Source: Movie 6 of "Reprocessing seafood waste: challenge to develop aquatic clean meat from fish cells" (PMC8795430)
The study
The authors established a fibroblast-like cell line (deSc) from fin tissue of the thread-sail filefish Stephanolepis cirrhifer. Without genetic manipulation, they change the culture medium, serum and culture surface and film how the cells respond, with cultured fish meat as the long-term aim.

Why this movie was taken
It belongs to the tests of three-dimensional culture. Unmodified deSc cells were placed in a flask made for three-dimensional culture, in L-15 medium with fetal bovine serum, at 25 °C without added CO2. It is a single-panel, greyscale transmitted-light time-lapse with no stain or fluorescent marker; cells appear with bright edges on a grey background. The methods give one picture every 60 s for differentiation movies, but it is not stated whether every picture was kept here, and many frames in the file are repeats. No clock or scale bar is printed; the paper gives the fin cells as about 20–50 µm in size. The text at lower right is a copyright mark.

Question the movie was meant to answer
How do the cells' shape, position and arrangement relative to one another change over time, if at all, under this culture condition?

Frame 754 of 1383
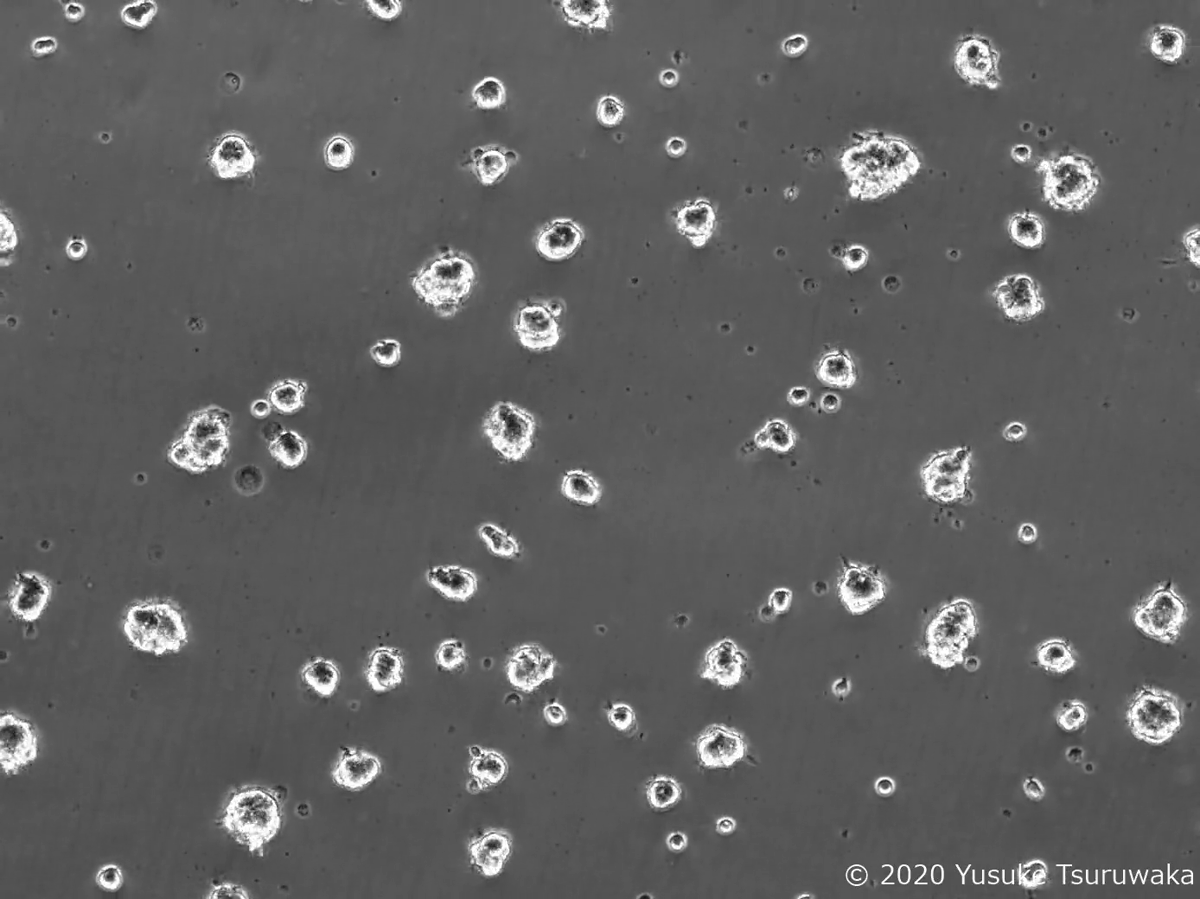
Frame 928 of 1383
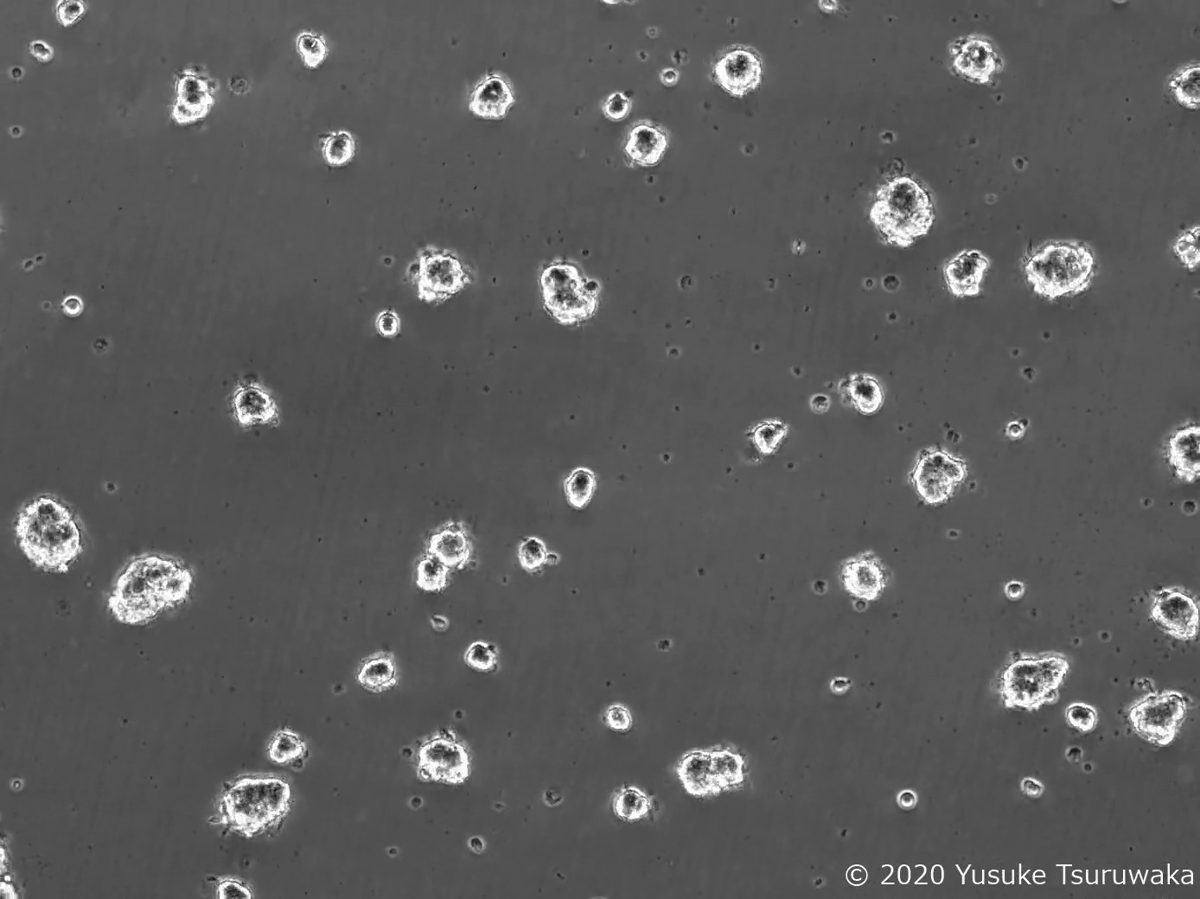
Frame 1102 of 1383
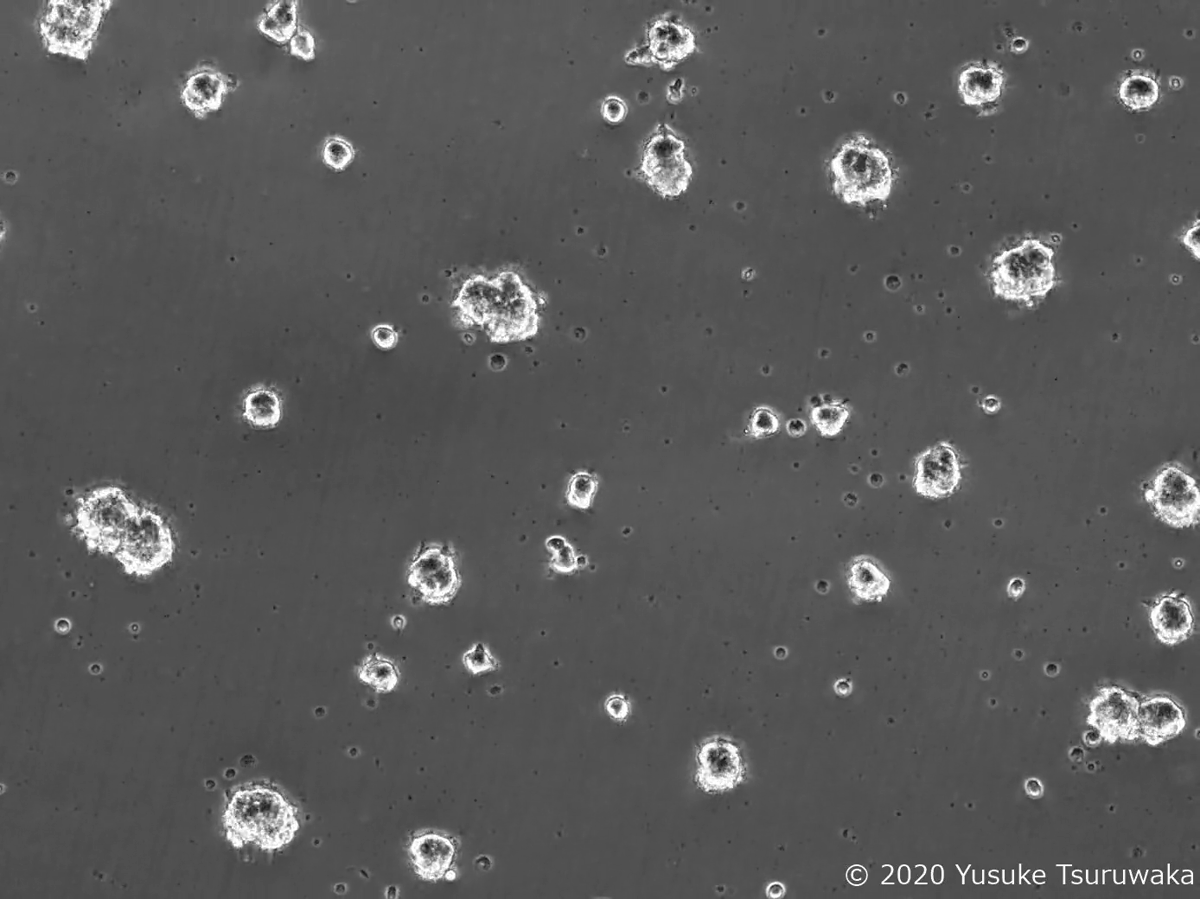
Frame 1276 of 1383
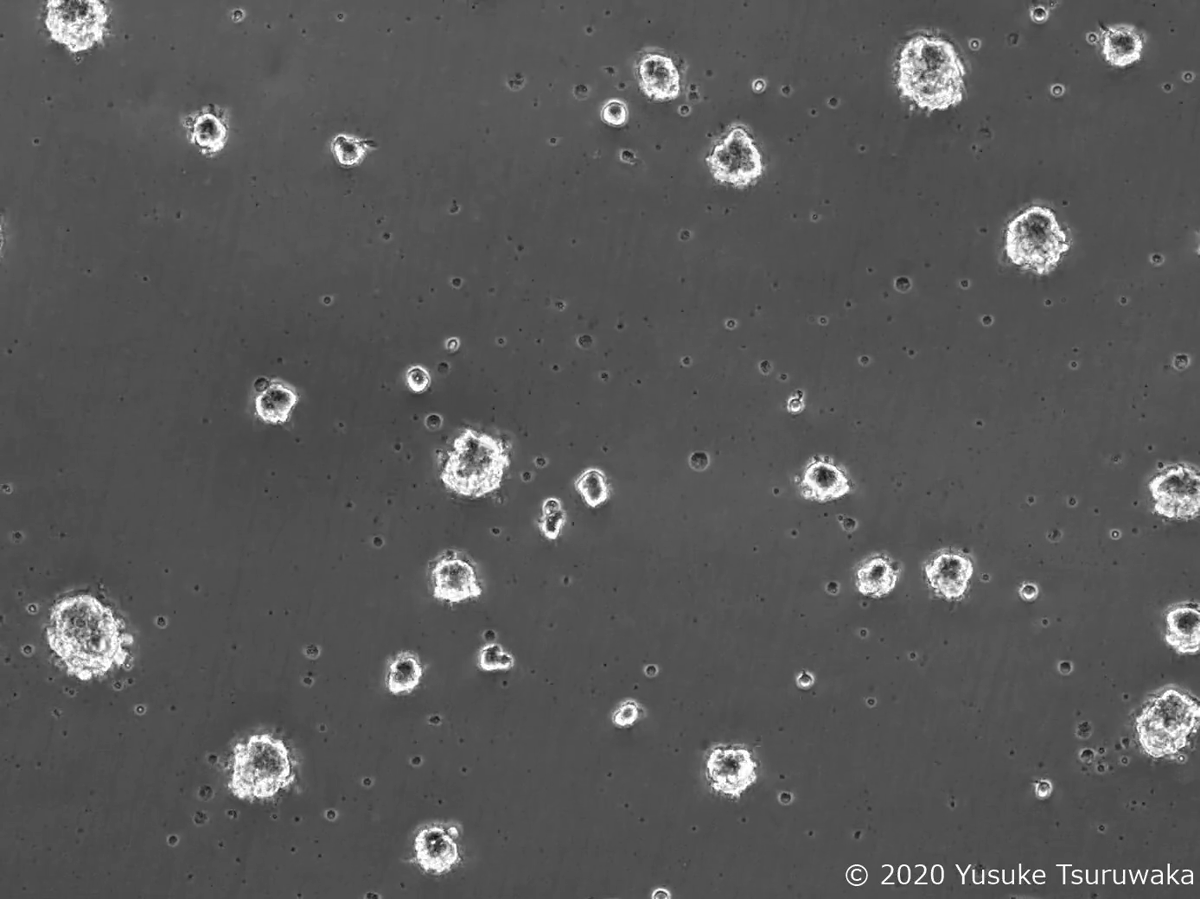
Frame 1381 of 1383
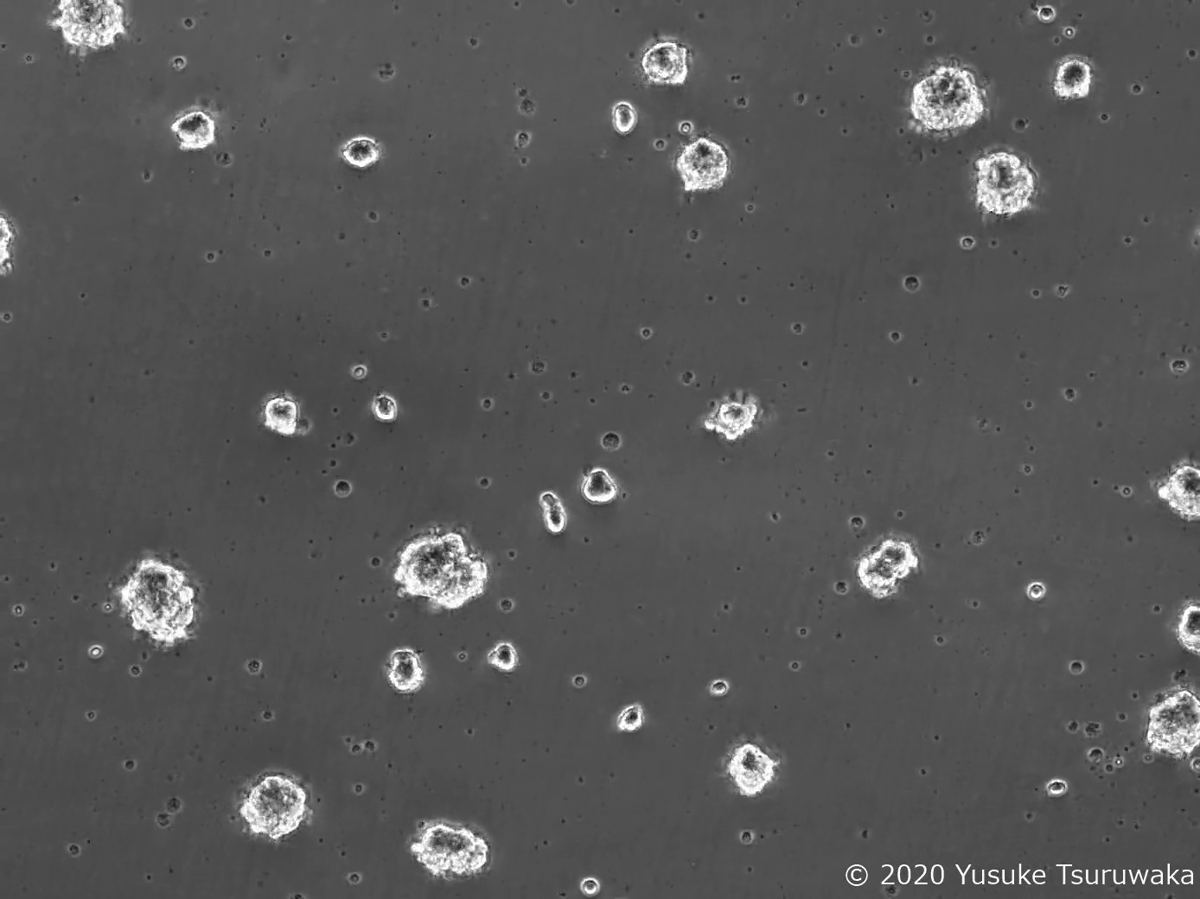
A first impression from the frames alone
A group of a few cells seems to rotate steadily in one direction and never rounds. Seen: the long axis is roughly upright at frame 1144, near horizontal at 1183, tilted upper-left to lower-right at 1223, upright at 1262, tilted or near horizontal at 1302, upper-left to lower-right at 1341 and upright at 1381. Read in order, this fits continued clockwise turning of about half a turn per 120 file frames, for two half-turns. The notes recorded repeated turning but not a constant direction or rate. The group stays near the same place and stays elongated. Established: small groups and doublets of some other cell types rotate persistently through polarised actomyosin and adhesion. Inference: an active rotor, possibly with polarity fixed by one junction, could both turn and resist rounding. A strand of matrix or a dead partner could also keep it elongated. The contact-sheet sampling is coarse and the body nearly two-fold symmetric, so direction could be aliased.

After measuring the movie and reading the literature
Tiny cell cluster rocks; it does not spin
One small elongated clump of fish cells that seemed to turn steadily clockwise in widely spaced frames in fact swings back and forth and ends close to its starting angle.

Tests that cannot be run come first: there is one clump, no inhibitor, no inert beads, no second spheroid movie. So the cause of its motion is untested, and nothing here extends beyond this clump.

As deSc fin cells gather into spheroids, a clump of about three lobes in mid-field stays elongated while its neighbours are round. The first reader, working from frames about 40 apart, joined its axis angles into steady clockwise rotation, perhaps an active rotor.

The angles are roughly right, but the rotation is not there. Across 93 kept pictures from 1105 to 1381 the axis travels 1117 degrees yet ends 18 degrees from its start, within -74 to +101 degrees of upright. Steps go both ways, 40 anticlockwise and 52 clockwise. The claim needs about 360 degrees. Given an artificially rotated crop, the same measure returned all of its -414 degrees, every step clockwise.

The round end cell is a built-in marker. With the followed end marked in all 93 pictures, this cell sits there throughout, blurred in about five. It swings from right, over the top, to left, at most about 12 degrees below horizontal, and never reaches the bottom. Both swings that decide direction are anticlockwise: +131 degrees at 1168-1180 and +139 at 1303-1321. Read the other way, as near two-fold symmetry allows at coarse sampling, they create the false spin. The second passes through compact shapes and is less secure; reversing its largest step would give about -198 degrees, still short of the claim.

Some results lean the other way. Two long stretches are clockwise-biased, and 49 of 83 steps with a well-defined axis are clockwise, a mild excess. Registration made one half-turn error that the images contradict.

Failure to round is partly right: axis ratio is mostly near 1.7, below 1.3 in 4 of 93 pictures, and about 1.3 before frame 1070.

Why it rocks is inference. Neighbours share no angular signal, but some share a little sideways motion, and round bodies are poor compasses. Active shape change with floor contact fits the ruffled edges and folding; passive jostling is possible. Three fast anticlockwise swings suggest a saw-tooth, but it was noticed afterwards and fails after 1321.

The paper reports spheroids taking in surrounding cells and shows them as stills in Fig. 4b; it does not mention turning in what I read. The nearest opened work, PMC8491951, shows truly rotating cancer-cell doublets that sometimes reverse. This clump adds no case of persistent rotation. Verdict: a real wobble, an aliased spin.

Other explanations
1. Persistent one-way rotor: about 3%. Came out against: net -18 deg, 40 of 92 steps opposite in sign.

2. Passive flow or stage motion as main cause of the rocking: about 15%. Angular-step correlation with 15 neighbours runs from -0.16 to 0.21. The nearest (64 px) moves 2.5 px rms per step against 4.7. Against dismissing it: x-displacement correlations reach 0.33-0.37 for some bodies, and near-round neighbours report angle poorly, so this does not exclude local swirl. No inert beads exist.

3. Passive jostling of a loose clump: about 20%; cannot be separated.

4. Shape change or tilt alone: contributes, since area and axis ratio vary, but the end cell visibly swings.

5. Repeated or spliced pictures: not among kept pictures, which all differ by at least 4.3 grey levels. File frames between them were not available.

6. Dead partner or matrix strand holding it elongated: cannot tell. A small dark body detaches around 1144-1168 and elongation persists.

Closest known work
Nearest: PMC8491951 (passages opened). Adherent MDA-MB-231 doublets rotate periodically, one about 7 times in 900 min with an abrupt reversal. Same: a tiny cohesive cell group that turns and reverses. Different: crawling cancer cells making many full turns; ours makes no demonstrated full turn.

PMC7787963 (passages opened): suspended mouse fibroblasts move, aggregate and compact. Same setting; no orientation in the passages read.

PMC4275901 (abstract opening only): suspended 3T3 fibroblasts show myosin-driven force fluctuations. Possible mechanism only.

PMC7616083 (abstract opening only): flagellated colonies as aggregate random walkers. Loose analogy.

Left as new: nothing established; only an irregular rocking of one clump, of unknown cause.

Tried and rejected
First tracking script printed nothing; redone on local crops. Registration gave one false half-turn. Other elongated bodies from frame 700: 2 tracks of 35 or more pictures, neither one-way (net -3 of 628 and -133 of 878 deg). Of 4 shorter ones from a check, one (913-970) went 79% clockwise but only -62 deg, so a brief one-way turn elsewhere is not excluded. No shared angular signal with neighbours. Six of seven other movies were not opened: they are other assays (corrects 'five' in my first version).

